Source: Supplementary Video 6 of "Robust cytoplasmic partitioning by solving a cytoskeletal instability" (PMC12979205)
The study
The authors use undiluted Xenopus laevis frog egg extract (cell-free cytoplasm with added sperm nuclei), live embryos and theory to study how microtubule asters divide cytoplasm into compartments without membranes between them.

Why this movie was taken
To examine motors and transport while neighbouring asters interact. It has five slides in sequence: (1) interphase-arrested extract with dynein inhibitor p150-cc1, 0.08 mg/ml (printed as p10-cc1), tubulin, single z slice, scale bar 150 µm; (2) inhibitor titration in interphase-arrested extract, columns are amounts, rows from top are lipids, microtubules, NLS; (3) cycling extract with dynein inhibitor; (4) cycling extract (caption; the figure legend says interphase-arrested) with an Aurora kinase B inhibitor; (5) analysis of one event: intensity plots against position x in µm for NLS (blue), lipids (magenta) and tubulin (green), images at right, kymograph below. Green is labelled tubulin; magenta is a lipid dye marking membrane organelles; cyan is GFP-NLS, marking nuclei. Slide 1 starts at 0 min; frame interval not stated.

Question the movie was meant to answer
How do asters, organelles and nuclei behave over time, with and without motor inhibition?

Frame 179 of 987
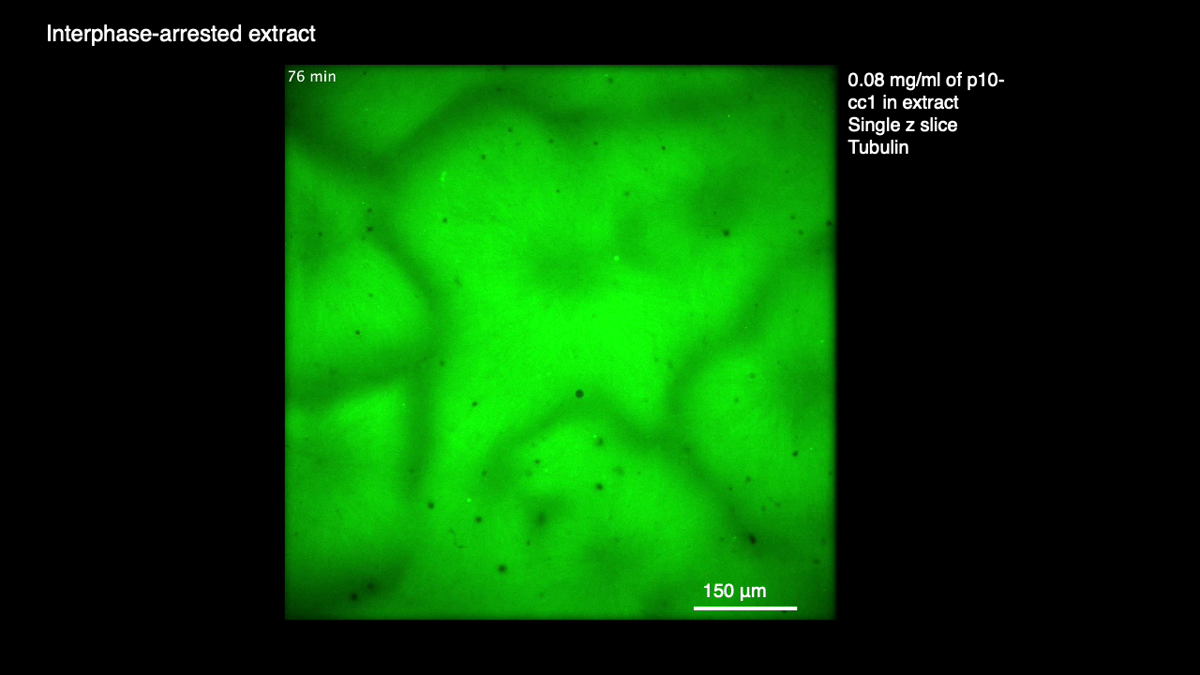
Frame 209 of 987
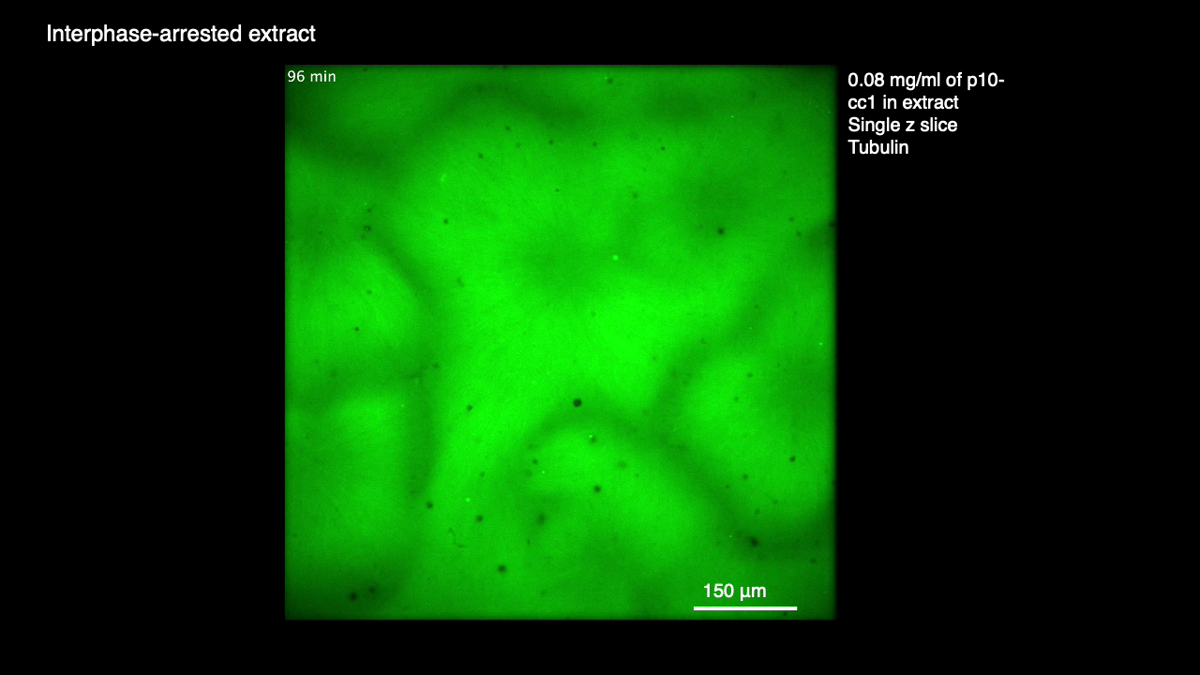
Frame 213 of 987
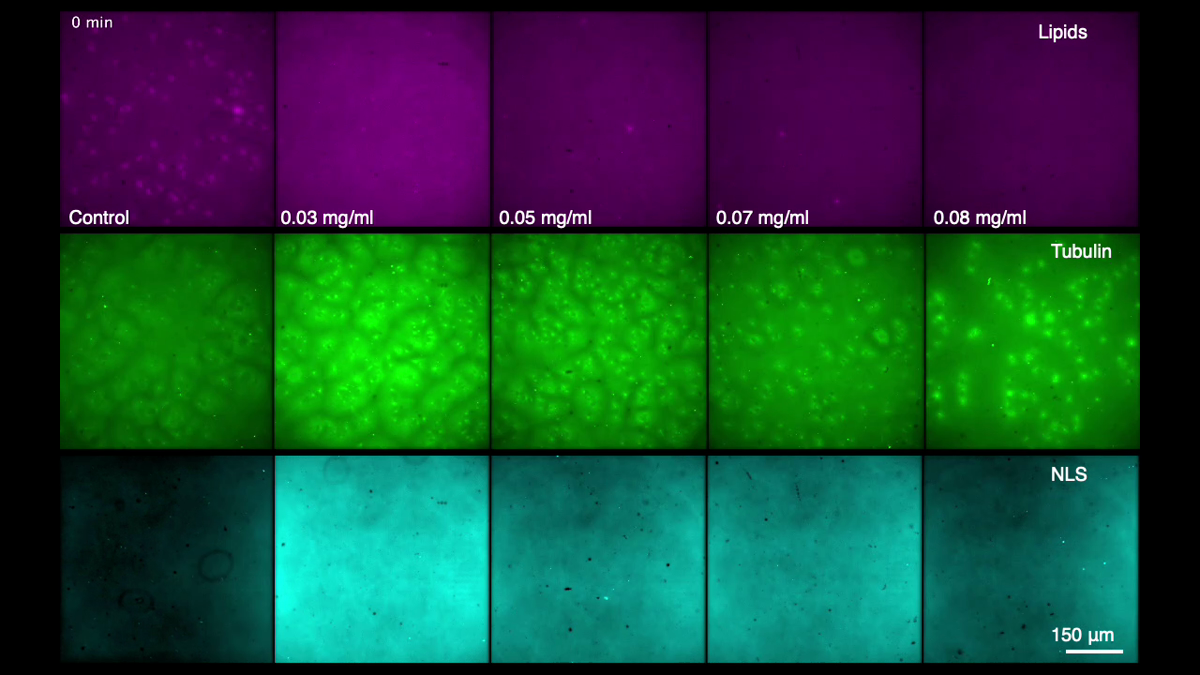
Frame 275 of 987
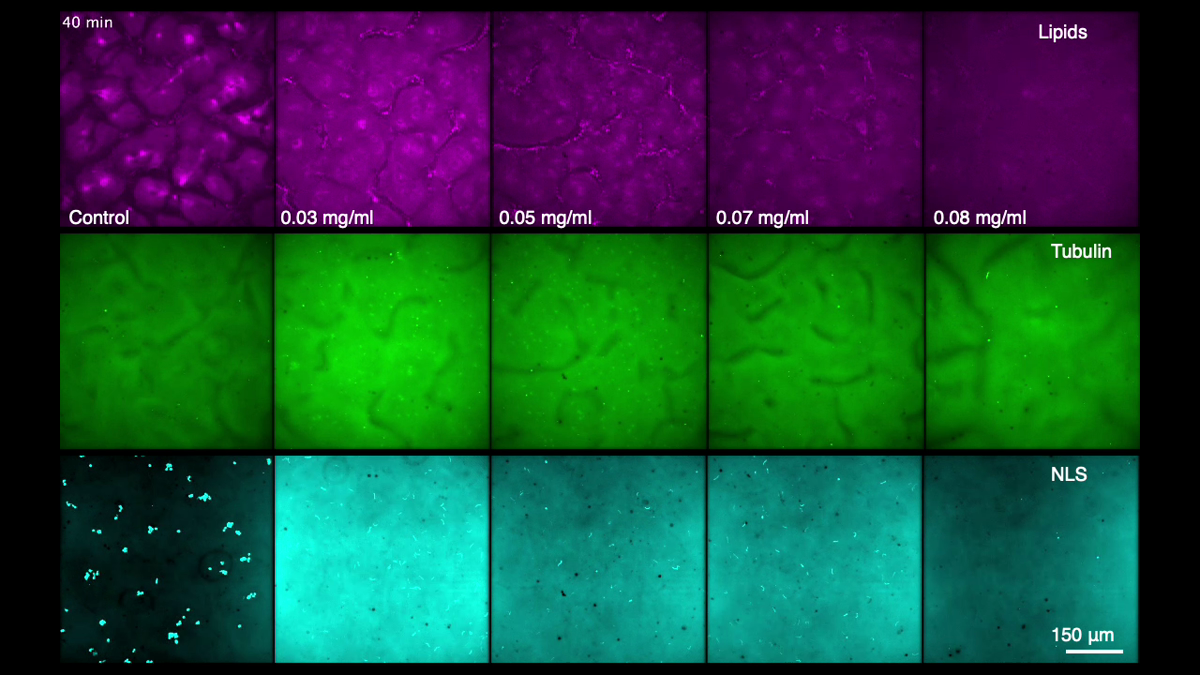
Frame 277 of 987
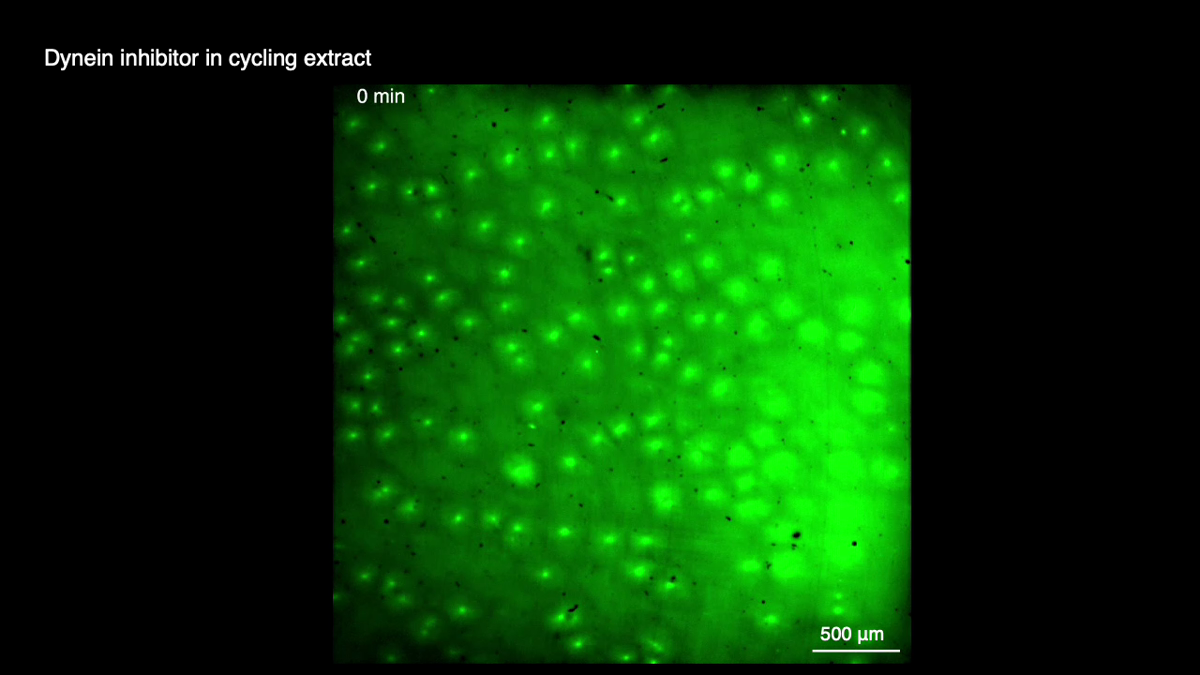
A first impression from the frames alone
Partly dynein-inhibited asters collect membrane as thin lines on their borders, reversing the control pattern. The frames show thin bright lipid lines along borders from about 8-16 min, sharpest at 40 min, at 0.03 and 0.05 mg/ml. Control borders are lipid-poor, and 0.08 mg/ml stays nearly uniform. Dynein is known to carry membranes inward in egg extract. An effect confined to intermediate doses suggests that residual transport is needed, perhaps kinesin-driven outward movement unmasked by weak dynein. Membrane stranded or squeezed between two growing fronts is an equally good guess.

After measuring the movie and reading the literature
Membrane lines where dynein-weakened asters meet
In one field at each of three partial doses of a dynein inhibitor, thin beaded lines of membrane formed where neighbouring microtubule asters met in frog egg extract, while the borders as a whole still lost membrane, so the normal pattern was weakened and decorated and not reversed.

In frog egg extract, dynein carries membranes towards aster centres and leaves membrane-poor gaps where asters meet. The first reader saw bright membrane lines on those borders at intermediate doses of a dynein inhibitor and called this a reversal.

The cause cannot be tested here: there is one field per dose, 2 min steps, no separate organelle labels and no kinesin block with dynein inhibitor. What follows is mostly about what is seen.

The lines are real. With borders drawn from tubulin alone, bright membrane pixels are about three times commoner there than on shifted copies at 40 min in 3 of 3 partial-dose fields (0.03, 0.05, 0.07 mg/ml; p=0.003 each), not in the control field, and in no field at 0 min. They are also visible in the authors' figure. Saturation and a channel shift do not explain them.

The dose window is nearly right: lines are brightest at 0.05 and clear at 0.07, which the reader left out. A faint border signal at 0.08 may be noise in a dim edge. The word 'reversal' is wrong. Mean membrane at early borders still falls, to -8.5, -7.2 and -4.3 % at 0.03, 0.05 and 0.07, against -20 % in control and no fall at 0.08. Control gaps hold stray beads as well. A dark strip beside the lines is visible locally, but averaged over whole segments the sides differ by only about 3 %, so a one-sided layout is not established.

Some results go the other way. Tubulin dips at the lines are not significant at 12 min, or at 0.05 at 40 min, and at 0.03 the bright excess at the original borders is gone by 40 min.

The simplest reading is that weak dynein removes part of the border membrane and the rest is stranded and compacted. Earlier work found dynein-driven organelle motion strongest at the aster edge, and neither inward nor outward motion with p150-CC1 (PMC7759381), which makes kinesin delivery less likely but was not a partial dose in what I read. Squeezing alone is doubtful because asters meet at 0.08 with hardly any line.

The source paper prints these fields in Extended Data Fig. 5 but says only that transport is partly to fully inhibited. The nearest paper, PMC12516129, reports ER left mostly outside microtubule compartments after dynein inhibition. Only the fine structure at partial doses is left as new, and it needs replicates.

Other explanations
1. Squeezing or advection between two fronts (about 18 %). For: lines are on the interface. Against: asters also meet at 0.08 with hardly any line. Untested.
2. Kinesin-driven outward delivery unmasked by weak dynein (about 12 %). For: brightness rises, peaks at a partial dose. Against: in PMC7759381 p150-CC1 left organelles moving neither in nor out, and the authors judged kinesins give no net transport; that was not a partial dose in the passages read. Barasertib (slide 4) was used without dynein inhibitor and is no test.
3. Dye aggregation, debris or tilted interface in z (about 10 %). For: beaded look, paired bright/dark edge. Against: absent at 0 min, on tubulin-defined borders (p=0.003), mixed directions. Aggregation of real membrane is not excluded.
4. Extract state or dye brightness differing between panels (about 10 %). Panels start at different aster stages, baseline lipid differs about two-fold; the dose order is unreplicated.

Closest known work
PMC12516129 (nearest; passages opened): frog extract with GST-p150-CC1 at 0.68 uM, ER 'mostly remained outside the microtubule compartments' while control ER gathered inside (Fig. 3E, n=2; figure not seen). Same: dynein inhibition leaves membrane in the microtubule-poor border. Differs: no centrosomes, ER label, no titration in the passages read.
PMC7759381 (opened): p150-CC1 stops ER motion both ways; dynein burst and brief ER depletion at aster edge. Differs: no graded dose or border lines in the passages read.
Left as new: the fine structure, a beaded bright line on a border whose mean membrane is falling, at partial doses. PMC12979205 (source, opened) prints it without comment. Cheng and Ferrell 2019 not opened.

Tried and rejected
First pass with on-screen labels unmasked gave false ridges at 0.08; redone with masks. Lipid/tubulin correlation for registration too weak to use, so panel geometry was used. Lipid rise at final lines is circular, as lines were picked on lipid. Tubulin profile across 40-min lines is nearly flat at 0.03/0.05, which speaks against a tight match at that time. Control ridges (474 px at 40 min) include merging aster centres; their tubulin shows no dip (p=0.15). In the gap/interior bead test treated panels' bright pixels fall in the 'interior' class; in control, gap beads exceed interior ones late (17.8 against 12.6 %). I earlier read the brightness values as falling with dose and the dark flank as clearly one-sided; both were too strong and are withdrawn.

